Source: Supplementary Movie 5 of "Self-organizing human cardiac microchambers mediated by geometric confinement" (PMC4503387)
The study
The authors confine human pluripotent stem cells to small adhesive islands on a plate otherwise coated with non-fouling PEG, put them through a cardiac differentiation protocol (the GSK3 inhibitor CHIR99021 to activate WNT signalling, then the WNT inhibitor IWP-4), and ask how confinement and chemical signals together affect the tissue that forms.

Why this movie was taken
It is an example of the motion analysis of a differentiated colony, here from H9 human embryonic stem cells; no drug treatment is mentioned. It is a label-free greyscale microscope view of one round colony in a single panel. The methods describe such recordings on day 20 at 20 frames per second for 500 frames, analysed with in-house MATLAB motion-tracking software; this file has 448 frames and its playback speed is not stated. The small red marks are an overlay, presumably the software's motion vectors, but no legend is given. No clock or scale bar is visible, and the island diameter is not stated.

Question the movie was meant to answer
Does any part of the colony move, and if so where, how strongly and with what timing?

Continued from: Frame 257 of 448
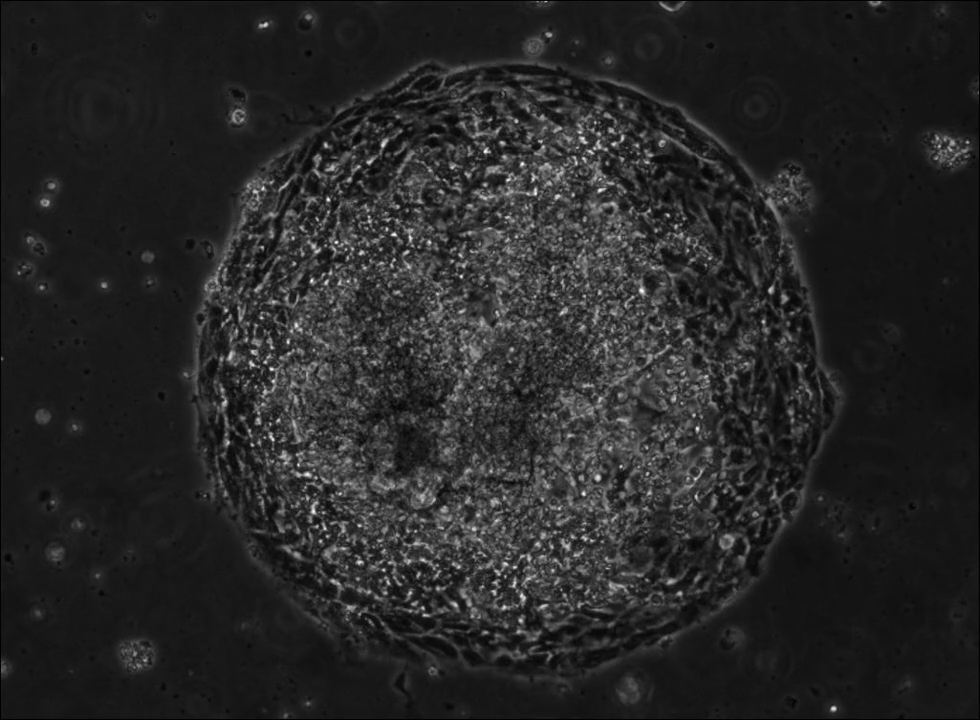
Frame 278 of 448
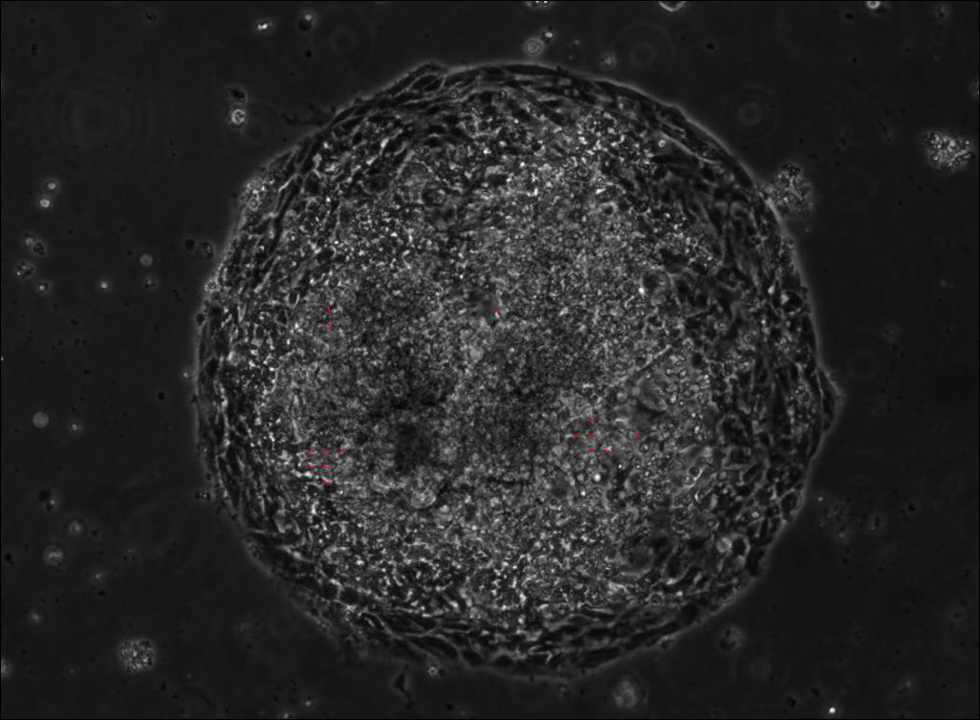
The main cardiomyocyte-like region fires its fifth beat within the predicted window. It lies still through frame 265, then at 266 to 268 shortens together across both flanks, the dense patches between them and tissue further up. By 271 almost nothing moves while the tissue is held short, and from 274 to 277 separate patches recoil, leaving small groups in both flanks by 278. Calcium is presumably being pumped away during recoil. The cycle is still about 55 frames, so a stable dominant pacemaker remains the likely explanation for this region.

At 275 the high interior patch begins to contract as the main region relaxes, and by 278 it is fully shortened, its two sides drawn together. It starts about 9 frames after the main onset, close to the delay in the second cycle but shorter than in the third, and after skipping the fourth. It is thus not being stretched by the recoil below it: its own cells contract, either on delayed and intermittent excitation from the main region or from a pacemaker of their own. The rim shows no organised motion.

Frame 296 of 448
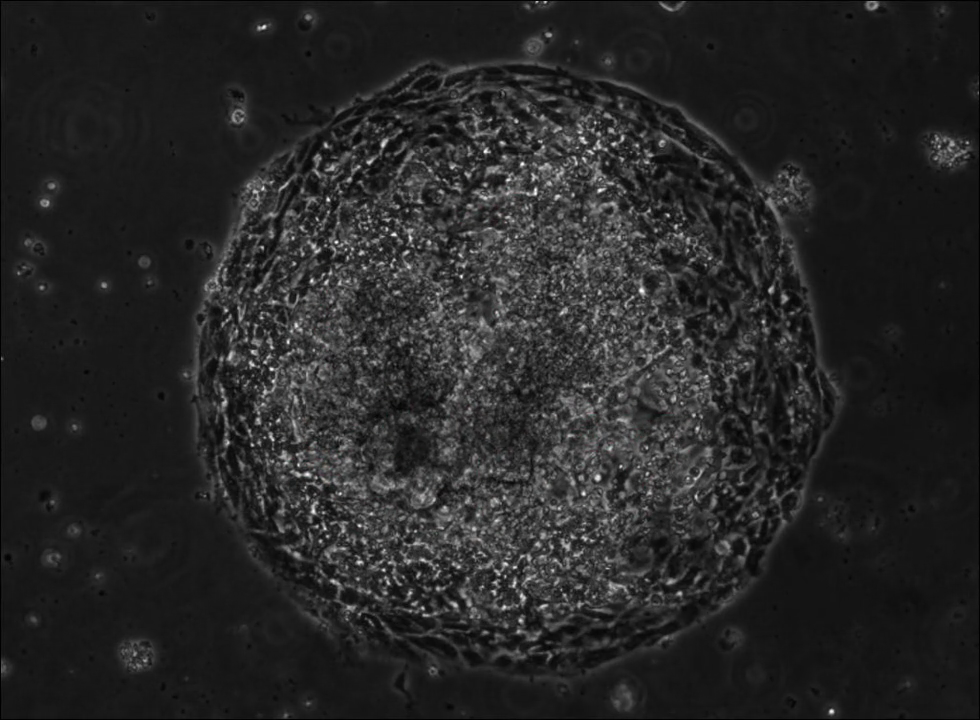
The main cardiomyocyte-like region completes its fifth relaxation while the high interior patch is still contracted. The small groups moving in both flanks at frame 278 are still by 281, so they were most likely the tail of recoil. The upper patch holds its shortened state to about 282, then recoils slowly, half-way by about 285 and nearly complete by 292, with no marks because each step is small. After that the whole interior rests through 296, and the dense patches and the crease between them keep their arrangement.

Detectable movement in the main region ran from frame 266 to 279, about 14 frames. Allowing for repeated images, that is roughly 0.45 to 0.5 seconds at 20 exposures per second, plausible for a calcium-driven twitch in immature cardiomyocytes, though calcium itself is not visible.

The upper patch's twitch lasts about as long but is shifted later, so the two regions behave like similar muscle activated at different times. At the established rhythm, the sixth main shortening should begin near frames 321 to 323.

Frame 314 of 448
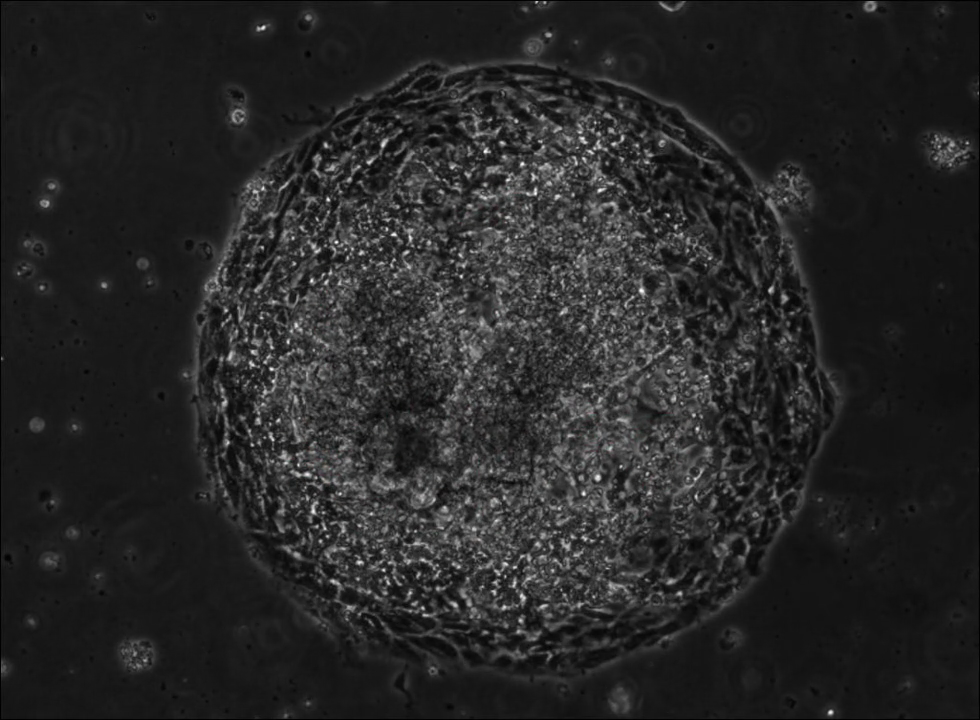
The cardiomyocyte-like tissue stays relaxed through the pause between its fifth and sixth beats. Neither the interior nor the rim shows organised motion from frame 296 to 314, and the dense patches, the crease between them and the flanking cells hold their positions, while loose particles in the medium drift slightly.

With the quiet already seen from 281, the main region has rested for at least 33 frames, about 1.1 seconds at 20 exposures per second once repeated images are allowed for, in line with the earlier pauses. No extra beat interrupts it.

The high interior patch rests too, so no late contraction of the kind seen after the third beat occurs in this pause. That does not rule out a pacemaker of its own, since its contractions have come at unequal gaps of about 65 and 100 frames. Pacemaker cells are probably drifting toward threshold, unseen here; main shortening is still due near frames 321 to 323.

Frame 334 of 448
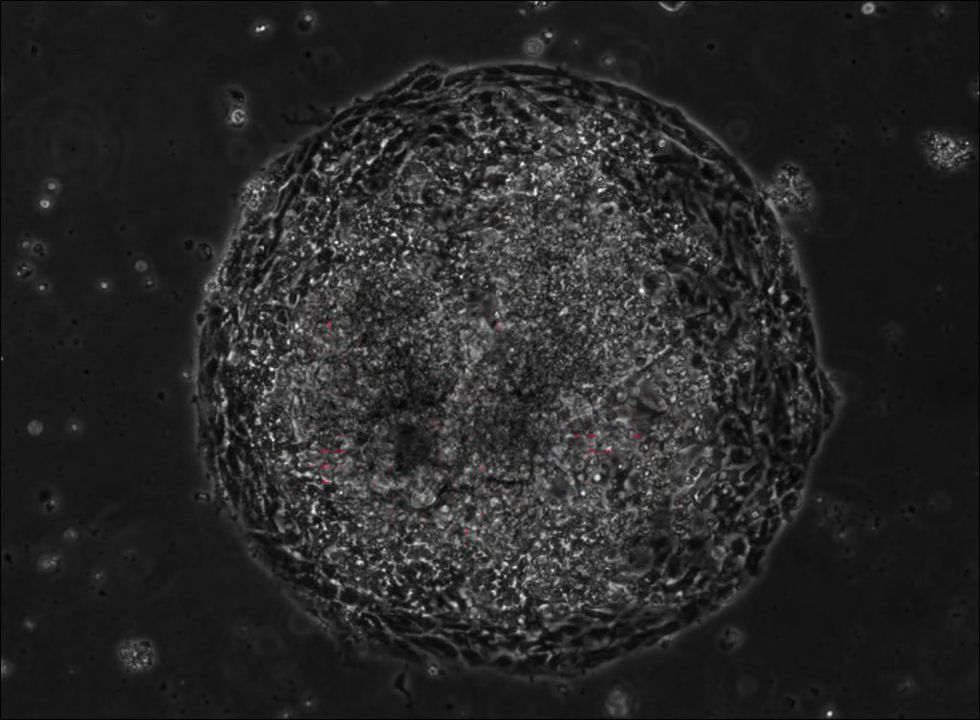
The main cardiomyocyte-like region fires its sixth beat on time. It lies still through frame 321, then at 322 to 324 both flanks, the dense patches between them and tissue further up one side shorten together. Almost nothing moves at 327, when the tissue is held fully displaced, and recoil follows at 331 to 333, about 56 frames after the last. Five cycles since the first onset average about 55 frames, near 33 beats per minute at 20 exposures per second, so a stable dominant pacemaker still fits best.

Shortening is completed within a few frames, whereas recoil is slower and marks fewer sites at any instant, though the whole region returns. This is expected if calcium release drives rapid shortening and slower calcium removal lets tension fall. The centre between the dense patches starts back first and the flank beside the darkest patch is last by one or two frames; small groups remain in both flanks at 334.

The high interior patch skips this beat, as it did the fourth. The rim still shows no organised motion.

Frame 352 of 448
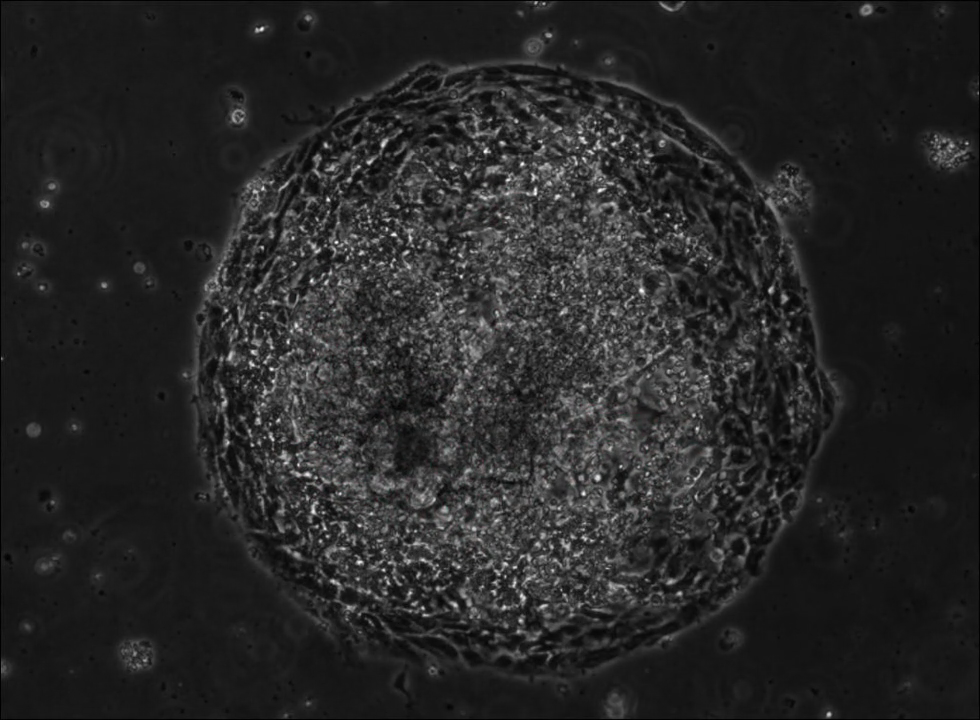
The main cardiomyocyte-like region completes its sixth relaxation and rests. The small groups still moving in both flanks at frame 334 are still by 337, and no organised motion follows in the interior or rim through 352. The flank sites relax last, but they outlast the tissue around them by only a few frames.

Detectable movement in this beat ran from about frame 322 to 334, some 13 frames, or a little under half a second at 20 exposures per second. That matches the fifth beat, so the twitch is about as repeatable as the rhythm, as expected if each action potential triggers a similar calcium release and removal, though neither is visible here. A small remaining displacement fades slowly after the marks stop. The high interior patch does not contract after this beat.

The dense patches and the crease between them keep their arrangement, so shortening was again reversible. Pacemaker cells are probably drifting toward threshold; the seventh shortening should begin near frames 376 to 380.

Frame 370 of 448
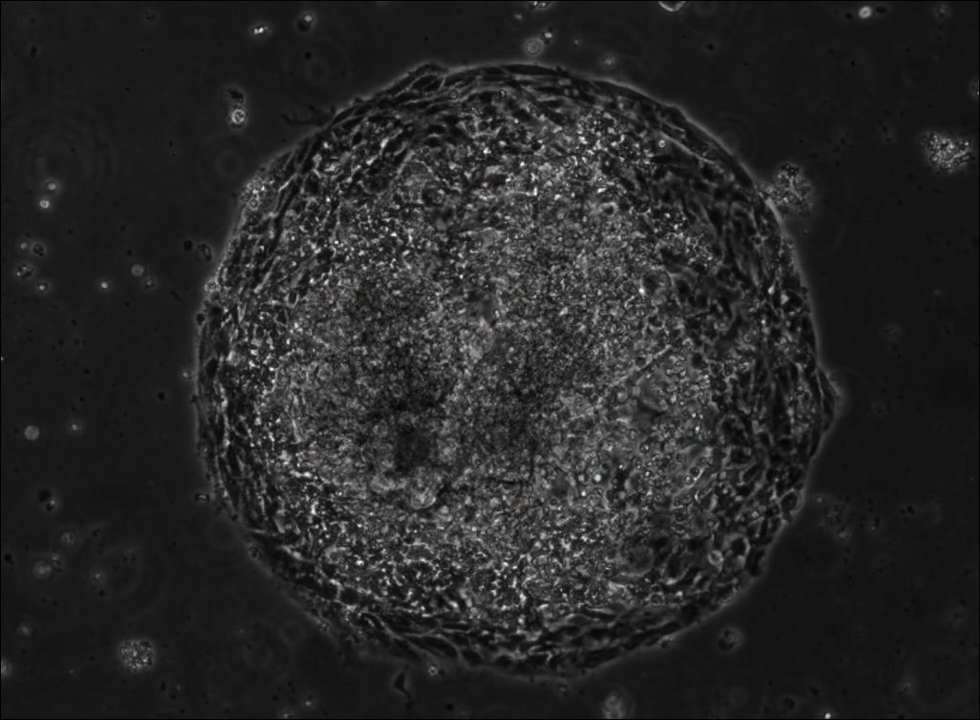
The cardiomyocyte-like tissue stays relaxed between its sixth and seventh beats. Neither the interior nor the rim shows organised motion from frame 352 to 370, and the dense patches, the crease between them and the flanking cells hold their positions, while loose particles in the medium drift slightly.

With the quiet already seen from 337, this rest has lasted at least 33 frames, about 1.1 seconds at 20 exposures per second once repeated images are allowed for. No small after-contraction interrupts it, and the high interior patch is silent too. In cardiomyocytes overloaded with calcium, spontaneous release from the sarcoplasmic reticulum can cause such delayed twitches, so a clean pause gives no hint of that instability here, although local releases too weak to move the tissue would go unseen. Pacemaker cells are probably still depolarising toward threshold. Stillness at 370 fits the rhythm, with the seventh shortening still due near frames 376 to 380.

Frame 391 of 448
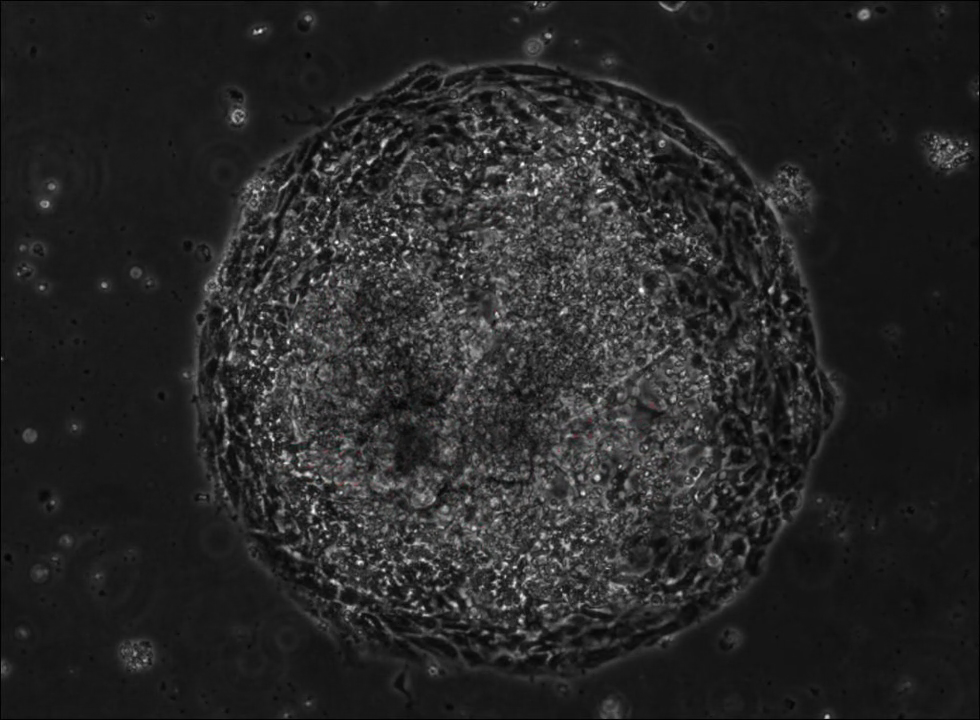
The main cardiomyocyte-like region fires its seventh beat on schedule, and this time the start of shortening is caught. It is still at frame 376. At 377 only small patches in both flanks are marked, by 379 the flanks, especially the one beside the darkest patch, have moved while the dense centre has not, and by 381 motion includes the dense tissue and one side further up. This supports reading the similar flank-only motion at 154 as early shortening. The flanks lead by only about one exposure, so they are probably activated slightly earlier, but the pacemaker cannot be placed.

Almost nothing moves at 384, with the tissue held displaced. Recoil follows at 386 to 390, about 56 frames after that at 331 to 333, and a few sites remain at 391.

The high interior patch contracts again at 387 to 389, its sides converging about 8 frames after the main onset. It thus follows some main beats at a similar delay, came late after the third and skipped the first, fourth and sixth. That pattern would fit weak coupling that conducts slowly and intermittently, with a separate pacemaker still possible; passive stretch does not explain it. The rim shows no organised motion.

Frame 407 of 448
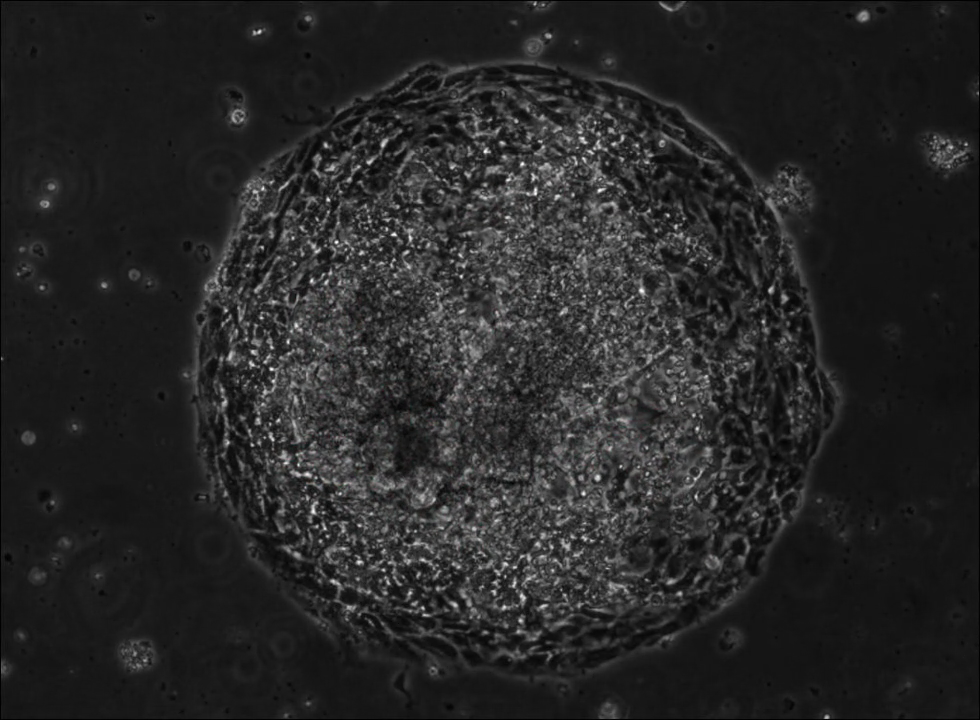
The main cardiomyocyte-like region completes its seventh relaxation, and the high interior patch finishes its own contraction a little later. The few sites still moving in both flanks at frame 391 are still by 394. The upper patch meanwhile peaks at about 392, holds briefly, reaches half recoil near 397 and is nearly at rest by 402, with no marks because its recoil is slow. The dense patches and the crease between them keep their arrangement, so shortening was again reversible.

Because the weak start of this beat was caught, its length is better defined: movement in the main region ran from 377 to about 391, 14 to 15 frames. The fifth and sixth beats lasted 13 to 14, so the twitch is essentially constant at about half a second at 20 exposures per second, and there is no sign of slower calcium removal. Pacemaker cells are probably drifting back toward threshold, with the eighth main shortening due near frames 431 to 435. The rim stays still.

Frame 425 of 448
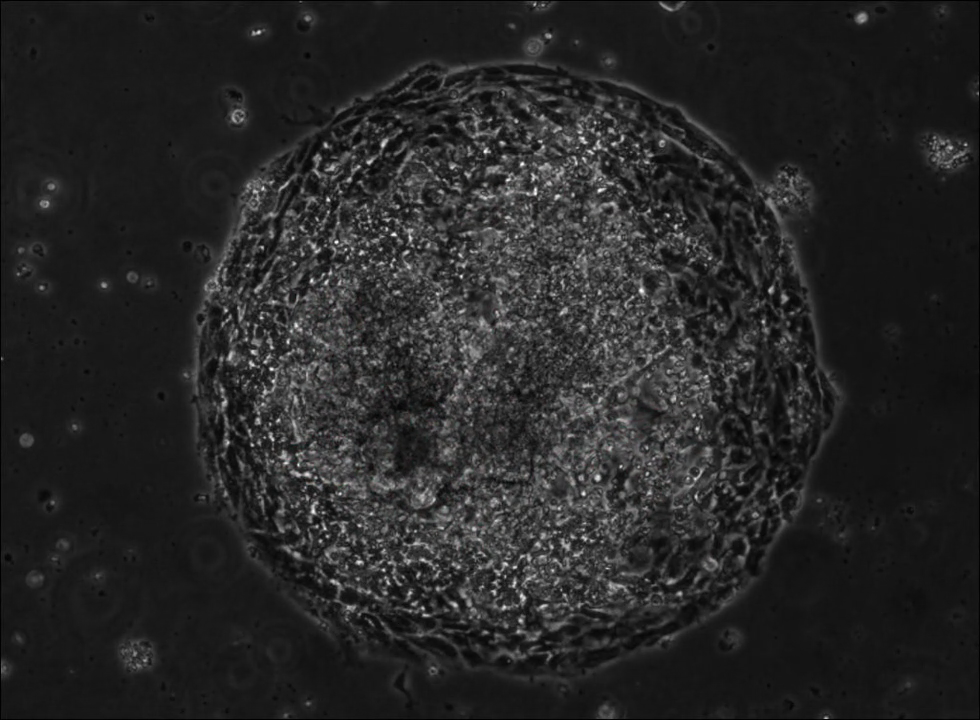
The cardiomyocyte-like tissue stays relaxed between its seventh and eighth beats. Neither the main region, the high interior patch nor the rim shows organised motion from frame 407 to 425, while loose particles in the medium drift slightly.

With the quiet already seen from 394, the main region has rested for at least 31 frames, about 1 second at 20 exposures per second once repeated images are allowed for. A detectable twitch of 13 to 15 frames in a 55-frame cycle leaves it at or near rest for roughly three quarters of the time.

The return is almost but not quite complete when the marks stop: the flanks and dense tissue recover a last few percent of their displacement during this pause, moving slowly apart. That fits tension falling to a low level, with calcium probably low enough for cross-bridges to stay largely detached, plus elastic recoil. Pacemaker cells are probably still depolarising unseen; stillness at 425 fits an eighth shortening near frames 431 to 435.

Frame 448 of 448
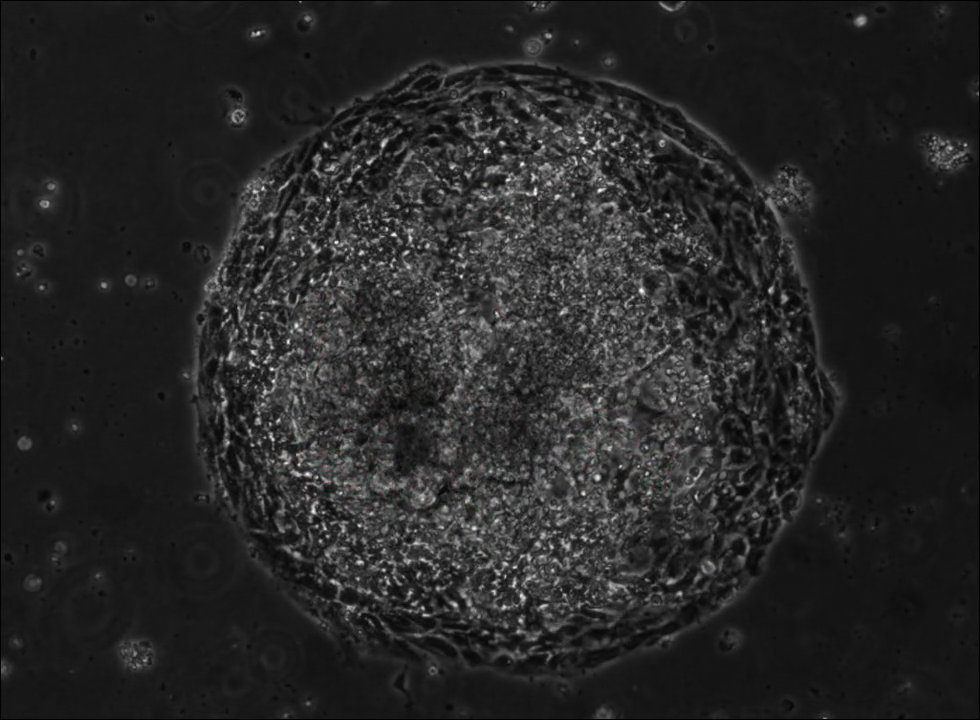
The main cardiomyocyte-like region fires its eighth beat on time, and its fast shortening is caught. It is at rest at frame 431, with at most faint motion at 433; from 434 to 436 the broad interior region, both flanks and the dense tissue between them, pulls together. By 437 and 440 the crease beside the dense patches is sharper while almost nothing moves, so the tissue is held shortened. Recoil spreads through both flanks and the darkest dense patch from 442 to 445; by 448 the crease has softened and only traces of motion remain.

At 440 a small group of marks lies in the flank opposite the darkest patch, as at 161. That flank is still being drawn slightly further inward, so it is not relaxing early; the pull is redistributed within the held tissue.

Onset comes about 56 frames after the seventh. The main cycle averages about 55 frames, near 33 beats per minute at 20 exposures per second. The high interior patch skips this beat. Throughout, contraction stays interior, in one large regular region and one smaller patch that fires only after some beats, and the rim never beats visibly. This is consistent with cardiomyocytes inside a non-contracting border, though markers would be needed to confirm both identities.

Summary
By the time of recording, this hESC-derived colony has a dense, multilayered interior and a rim of elongated cells lying along the edge of the island. Much of the interior beats spontaneously, most likely as electrically coupled cardiomyocytes. The movie opens on the tail of one beat (frame 2). Eight more follow, with onsets at about frames 46, 100, 154, 211, 266, 322, 377 and 434.

Each beat has fast shortening, in which the flanks and the tissue above and below converge on the dense centre, then a brief near-still hold and slower recoil. Detectable movement lasts about 13–15 frames and a rest of roughly 40 follows; the tissue returns to its starting arrangement. The cycle is about 55 frames. One image in three repeats the one before, so at the stated 20 exposures per second this is about 1.8 seconds, near 33 beats per minute, with a twitch of about half a second. The regularity suggests one stable pacemaker for this region. Calcium release and removal, known to drive such twitches, are not visible here.

A second, smaller patch high in the interior contracts on different timing: it is already shortened at frame 2, then shortens at about 109, 174, 275 and 387, and is silent in the other cycles. The rim shows no organised motion. The kymograph supports this along one line through the outer colony, where cell bands stay straight and the only slanting trace is a drifting particle.

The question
Parts of the colony move, and the movie answers where and when clearly, but how strongly only in relative terms. The main region, a little off-centre and covering somewhat under half of the colony, includes two flanks, the dense patches between them and tissue up one side. Frames 47, 101, 213, 267, 324, 381 and 436 show broad contraction; 154 and 377 show early shortening, which begins in the flanks; 56, 111, 164, 220, 275, 331, 388 and 444 show recoil. Frames 257 and 352 show rest. The tissue travels only about 0.3% of the island's width. The second patch covers less than a tenth of the colony; its two sides approach by about 1.6% of their spacing, which shows active shortening. Without a scale, speed and force cannot be measured. Cardiomyocyte identity needs markers.

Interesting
First, the upper patch does not simply follow the main region. It contracts about 8, 19, 9 and 8 frames after the main onset in cycles two, three, five and seven, and skips one, four, six and eight. I am confident that it contracts itself, because its sides converge and at 174 it does so while the main region is nearly still. The cause is open: slow, intermittent conduction through poorly coupled tissue, or a separate pacemaker. In cultured cardiomyocyte sheets, geometry and admixed fibroblasts can delay or block conduction regionally (PMC6610482). Voltage mapping of both regions, and pacing the main one, would separate these.

Second, the beating tissue is off-centre although the island is round, and the main and upper regions are separated by tissue that moves much less. Edge confinement alone would not predict this; uneven seeding or differentiation may contribute. I am confident of the asymmetry, not the cause. Troponin T staining and averaged motion maps of many colonies would show whether position is random.

Third, the flanks start before the dense centre, by about one exposure (155, 379), while the centre relaxes first and the flank beside the darkest patch last. The small movements at 161 and 440 in the opposite flank are further inward pull, not early relaxation. Activation order, regional calcium handling or uneven stiffness could explain this. Confidence is moderate for the order and low for the cause; faster voltage and calcium imaging would test it.

